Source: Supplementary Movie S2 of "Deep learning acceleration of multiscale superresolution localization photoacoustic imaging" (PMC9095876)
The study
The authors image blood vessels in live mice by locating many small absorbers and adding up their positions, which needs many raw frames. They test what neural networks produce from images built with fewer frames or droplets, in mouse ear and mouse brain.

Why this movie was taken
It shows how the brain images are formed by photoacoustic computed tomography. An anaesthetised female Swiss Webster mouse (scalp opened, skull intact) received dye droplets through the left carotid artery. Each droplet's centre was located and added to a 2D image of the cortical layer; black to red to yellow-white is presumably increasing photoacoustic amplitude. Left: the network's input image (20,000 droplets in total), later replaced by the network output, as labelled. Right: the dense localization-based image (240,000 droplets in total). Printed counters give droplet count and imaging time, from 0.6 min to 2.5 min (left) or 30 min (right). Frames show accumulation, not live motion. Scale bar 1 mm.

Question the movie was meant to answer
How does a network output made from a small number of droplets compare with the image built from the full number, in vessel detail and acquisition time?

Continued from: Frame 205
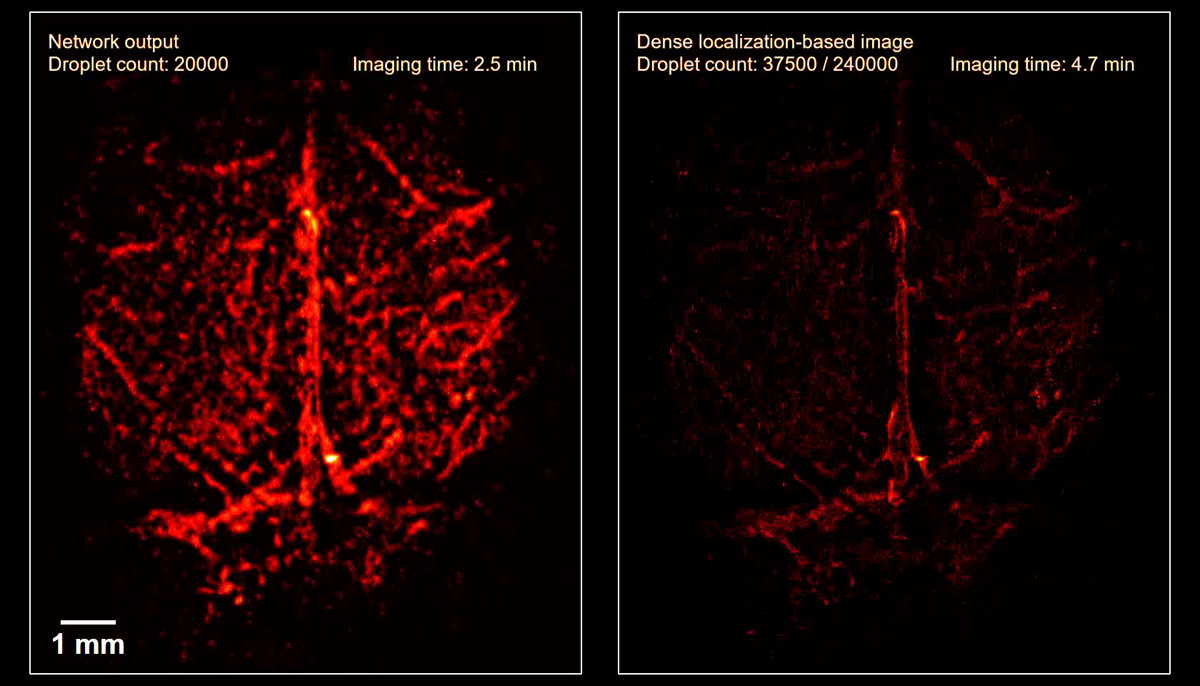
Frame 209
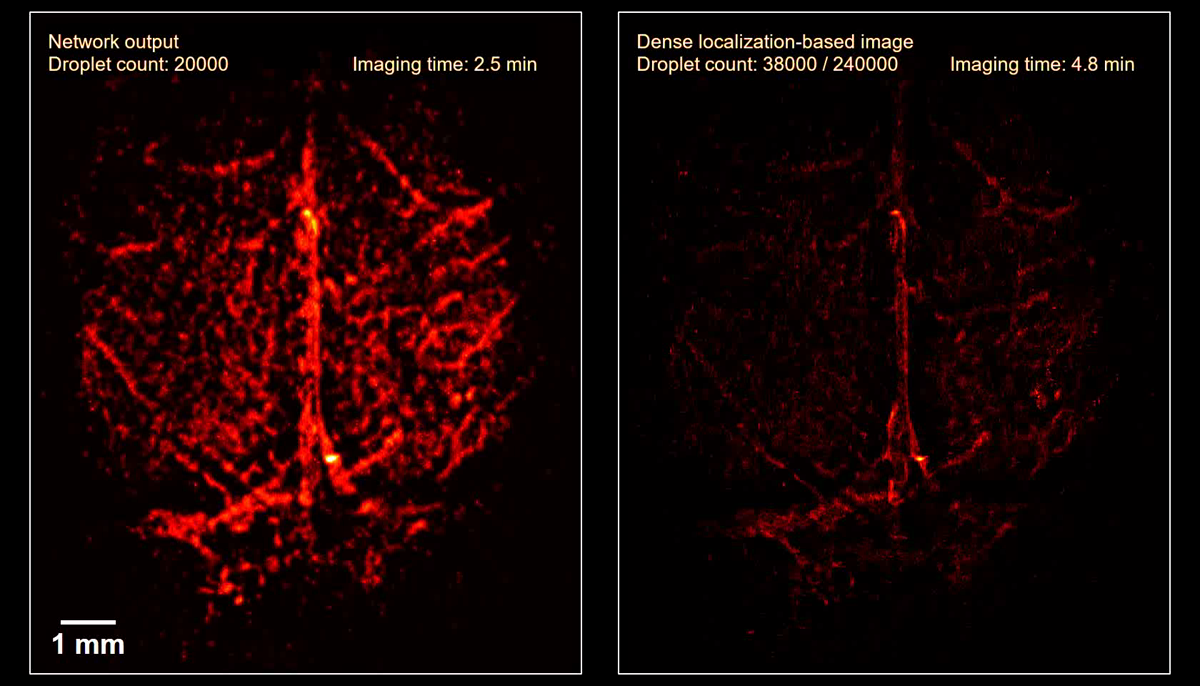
The cortical vessels show no visible change: 500 more droplets, nominally about four seconds of flow and just over 1% of the dense count, leave every traced channel on its course. The midline trunk still shows paired lines, and the frontal branching vessel keeps its gaps. A step this small cannot show a change in flow or test the network.

In the hemisphere with the predicted lateral branches, the dense map holds several faint rows of dots, including a short curved one toward the back outer edge, roughly where the network draws continuous vessels. These are probably real, sparsely sampled surface branches. However, the dense map presumably includes the 20,000 droplets given to the network, so this match is not independent support. That would need later droplets to fill the same rows.

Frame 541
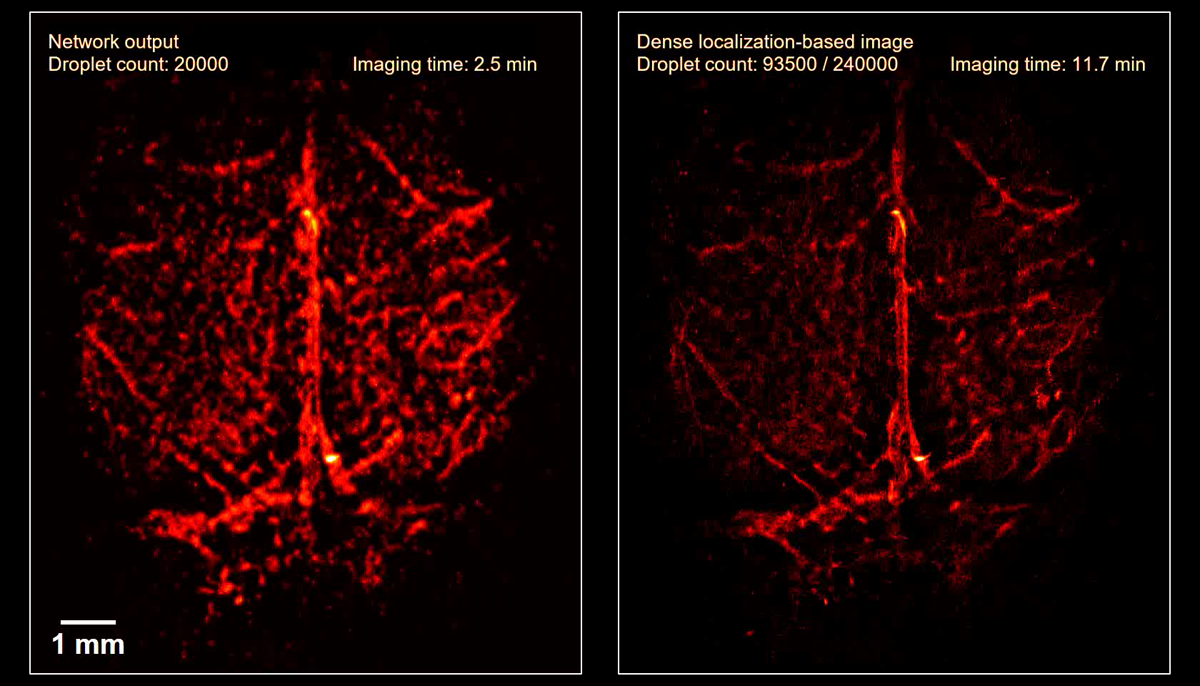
Blood flow has now carried enough droplets through the smaller cortical vessels to confirm many of the network's predictions. The dense map gains 55,500 droplets over 6.9 min, and none of these was in the network's input, so their positions are an independent test. The oblique vessel at the outer edge of one hemisphere and several lateral branches opposite fill in along the predicted courses, as expected of slowly sampled real lumens rather than new or dilating vessels.

The blotchy mesh between branches also gains support. About 70% of its ridges lie in the 30% of nearby cortex that gained most from later droplets, against about 30% when the two are shifted apart. Much of the mesh therefore probably follows small perfused vessels, though roughly a quarter of it does not match, and patchy scatter alone does not prove each connection.

The dense map also shows what the network lost. A frontal arc continues further toward the midline, a thin winding lateral vessel and a narrow posterior loop separate into finer lines, and a second thin line leaves the outer oblique vessel. The trunk keeps its paired lines. The slower hemisphere has largely caught up, with the signal ratio down from about 1.3 to 1.1. The dense map is 39% complete.

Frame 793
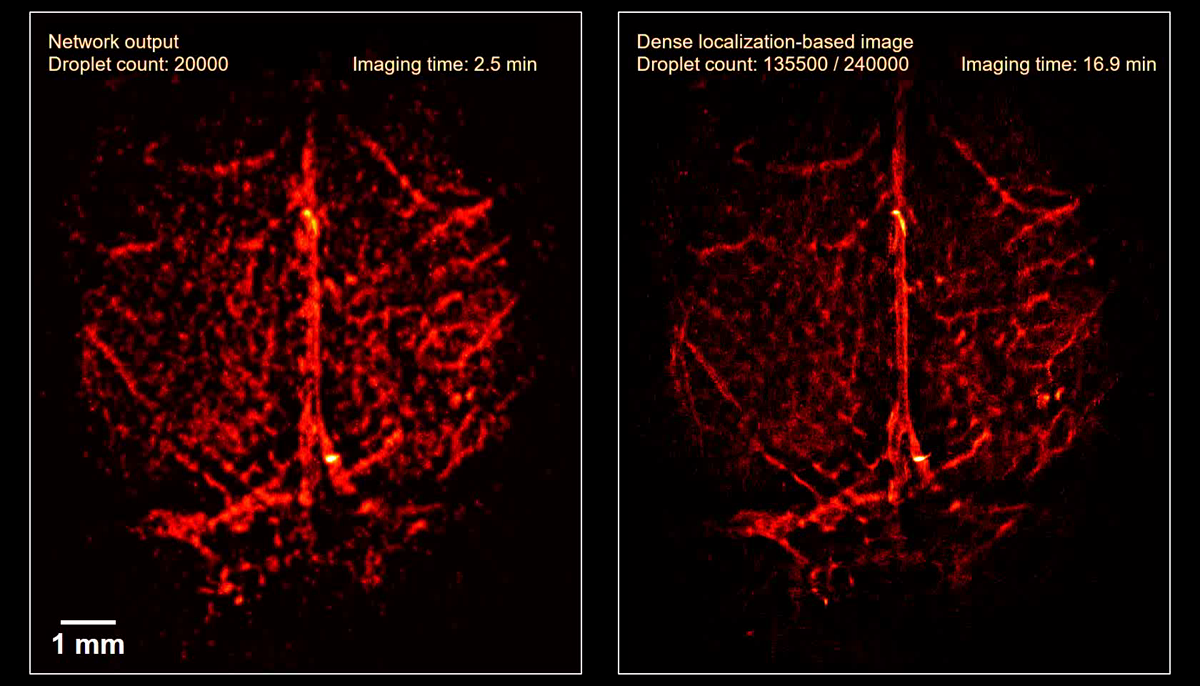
Blood flow keeps carrying droplets into smaller surface vessels, and the dense map, now 56% complete, mainly deepens its sampling of them. The 42,000 added passages strengthen known courses with no clear widening, as expected of fixed lumens sampled repeatedly. The lateral branches opposite the long sideways arm grow firmer, giving the network's predictions further support.

Finer anatomy also becomes clearer. At the outer edge of the other hemisphere, the second thin line beside the oblique vessel firms, where the network drew only a broken faint row. Behind the fork, dots now outline a small loop that the network left as blobs. The spots ending the thin winding vessel brighten, perhaps where it dives into cortex or where droplets slow.

Between branches, scatter thickens into patches and short streaks but few continuous vessels. Penetrating vessels and capillaries, overlapping in this flat view, probably contribute. This interval's droplets again concentrate on the network's mesh well beyond chance, so much of it probably reflects real perfusion, although individual connections remain unproven.

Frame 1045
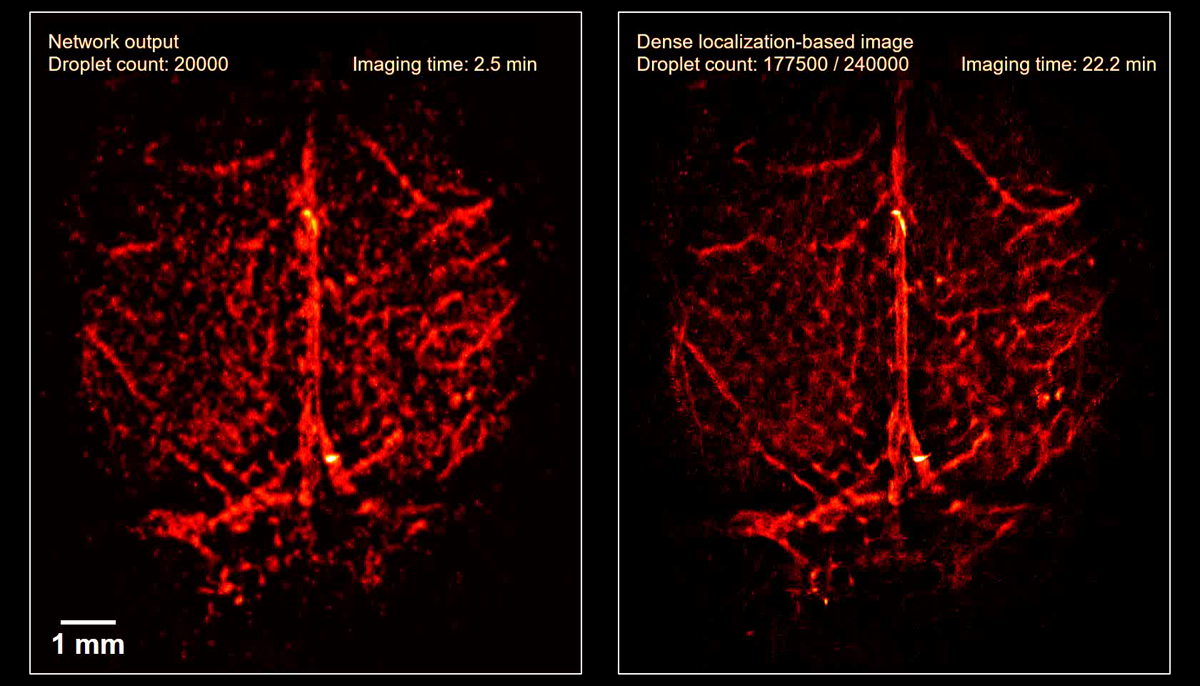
Blood flow keeps adding droplets, but the cortical map is approaching diminishing returns. The dense map gains 42,000 droplets, as many as in the last interval, yet its displayed gain is about a sixth smaller overall and roughly 30% smaller between branches. The fork, winding vessel and lateral branches keep their courses and become only slightly firmer, as expected when most passages repeat positions already drawn.

The clearest local gain is within the midline trunk: its weaker side, facing the hemisphere with the long sideways arm, brightens by over 40%, against about 10% for the stronger side. Small spots along that flank brighten too, perhaps veins entering the sinus. The late filling fits a separate, less visited vessel beside the main one, or one wide sinus whose two margins are sampled unequally.

Between branches, some short streaks firm up in the hemisphere with the lateral branches, while the other still holds mostly diffuse scatter, probably from small vessels overlapping in depth. At 74% complete, with 157,500 droplets the network never received, its main branches stand. About three quarters of its mesh ridges lie on the cortex most strongly marked by later droplets; the remainder may be links between chance dots.

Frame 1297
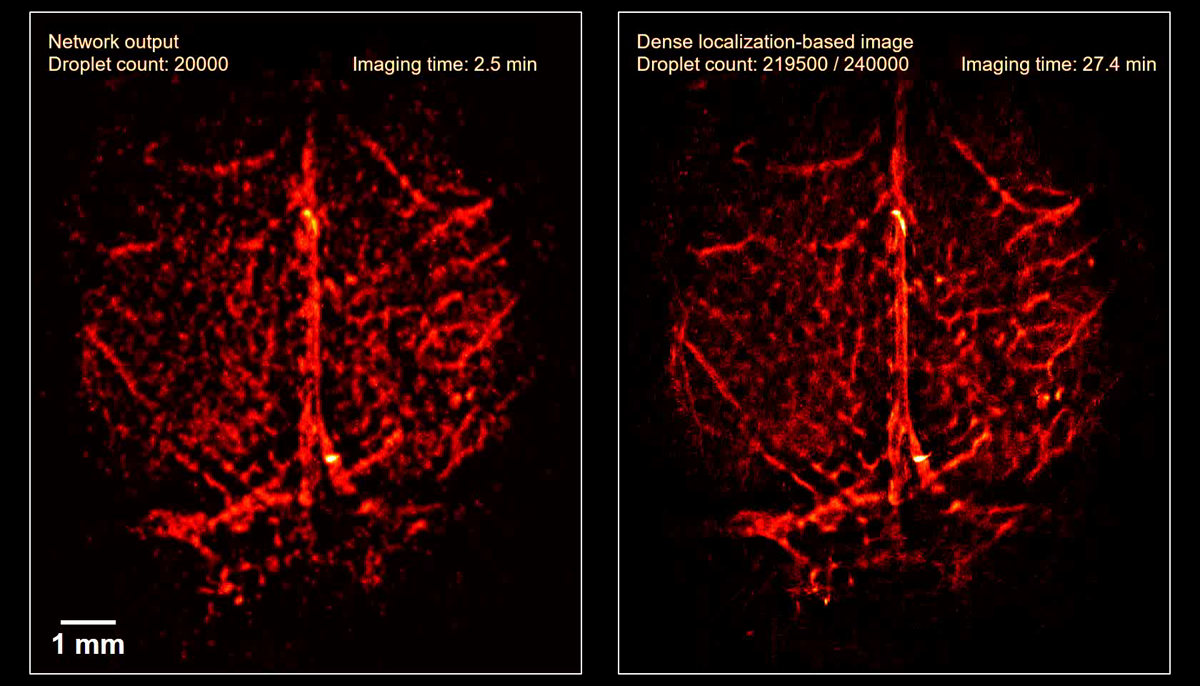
The cortical blood supply is now almost fully sampled, and 42,000 more droplets draw no clear new vessel. The midline trunk, fork, lateral branches and winding vessel stay on their courses and mostly firm only slightly, which suggests that most passages repeat positions already traced and that those lumens held still during the recording.

The weaker side of the trunk is still the main exception: it gains about 30% while the stronger side gains about 5%, so the paired lines become more even. Small spots along that flank continue to brighten, and the small spot beside the midline in the other hemisphere keeps growing slowly, consistent with repeated passages rather than one brief event. Scatter between branches thickens a little in both hemispheres without joining into long vessels. Many small vessels overlapping in depth would do this however many droplets arrive, though localization error could add to it.

At 91% of the full count, the network's main branches hold up after one-eleventh of the droplets and time. This interval's droplets also still concentrate on its mesh. The trunk's paired lines remain cleaner in the dense map.

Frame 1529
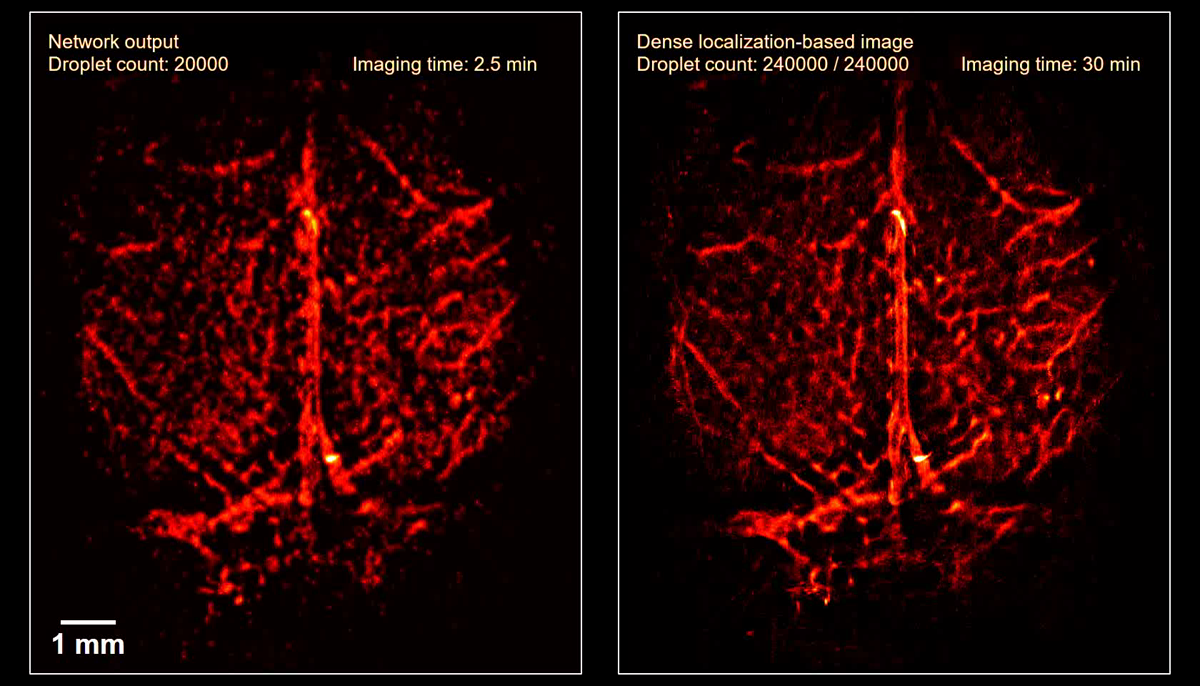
The cortical blood supply has now been sampled to the full count, and the last 20,500 droplets draw no clear new vessel. That is slightly more than the network's whole input, which traced most of the trunk system from nothing. The map is levelling off in layout because droplets keep revisiting known positions; because the clock tracks the count exactly, it cannot say whether flow or delivery changed. Levelling off does not mean every capillary is resolved: small vessels overlapping in depth probably still merge into the scatter.

With one-twelfth of the droplets and time, the network recovers the midline trunk, posterior fork, frontal vessel and main lateral branches, at nearly the widths of the final map. Nearly 80% of its mesh ridges lie on the 30% of nearby cortex that gained most from later droplets, against about 30% by chance. The network predicts these later positions better than a fresh sample of nearly 60,000 droplets predicts the rest. It may have learned from related brain data, or used faint input droplets the display hides; the movie cannot tell.

The dense map separates more cleanly the trunk's paired lines, the channel within the fork and the thin line beside the outer oblique vessel. Without flow direction, artery and vein identities also stay provisional.

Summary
Blood carries dye droplets through the cortical circulation, so each localized droplet marks a perfused lumen. At 0.6 min, 4,500 droplets outlined only a midline trunk and its posterior fork, probably dural sinuses. By 2.5 min, 20,000 droplets had made the trunk nearly continuous and outlined some surface branches, while smaller vessels remained dots. This order is expected if droplets enter high-flow channels often and small branches rarely; microbubble work in rat brain likewise fills large vessels in seconds and the smallest over tens of minutes (PMC6385220). By 11.7 min, lateral branches and an outer oblique vessel had filled in along fixed courses, as expected of repeatedly sampled lumens, not growing or dilating ones. After about 17 min the layout hardly changed, though the trunk's weaker side kept filling. At 30 min, 240,000 droplets gave a finely separated tree, with overlapping small vessels probably forming the remaining scatter. Every counter pair fits 8,000 droplets per minute, so the time may be calculated from the count. In a similar earlier protocol droplets were infused in pulses every 4 min (PMC6445830), so real delivery may have varied.

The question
The movie answers largely yes for layout. With one-twelfth of the droplets and time (2.5 against 30 min), the network recovers the trunk, fork, frontal vessels and main lateral branches, at close to their final widths. The 4.5 min frame shows these predictions beside a sparse dense map; the 11.7 and 30 min frames confirm many using droplets the network never received. Even its blotchy mesh is mostly supported: nearly 80% of the ridges lie on the 30% of nearby cortex that gained most from later droplets, against about 30% by chance. Fine detail is worse: the trunk's paired lines and fork channel partly merge, and the thin line beside the oblique vessel is broken up. The agreement exceeds what a separate sample of nearly 60,000 droplets achieves in this display. The network may have learned from related brain data, or used faint droplets the display hides. One animal, unknown training data and no live flow leave general accuracy untested.

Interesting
The midline trunk contains paired lines, one filling much later than the other. Earlier work saw a hollow sagittal sinus and blamed slow droplets near its wall being easier to catch; it also saw opposite flow directions along the sinus, suggesting overlapping vessels (PMC6445830). I am confident of the lines but unsure of the cause. Faster imaging should fill a single hollow sinus, whereas droplet tracking with depth resolution would show separate vessels.

Small spots, at the trunk's front hook, on one fork arm and ending the winding lateral vessel, stay unusually strong. They kept growing for many minutes, which argues against a single lodged droplet. Steeply diving vessels, junctions or slowing droplets could produce them. Confidence in any one cause is low; dwell times in raw frames and two-photon imaging would separate them.

The hemispheres start equal, but by 2.1 min one carries about 1.4 times the signal of the other, falling to about 1.1 by 11.7 min. In the earlier protocol the left carotid catheter points to the heart and droplets reach the brain through the right carotid, so unequal supply through the circle of Willis is possible. A tilted imaging plane or uneven infusion pulses could also contribute. The asymmetry is measured; its cause is a guess. First-pass timing in each hemisphere, and repeating the scan with injection through a vein and both carotids intact, would help.

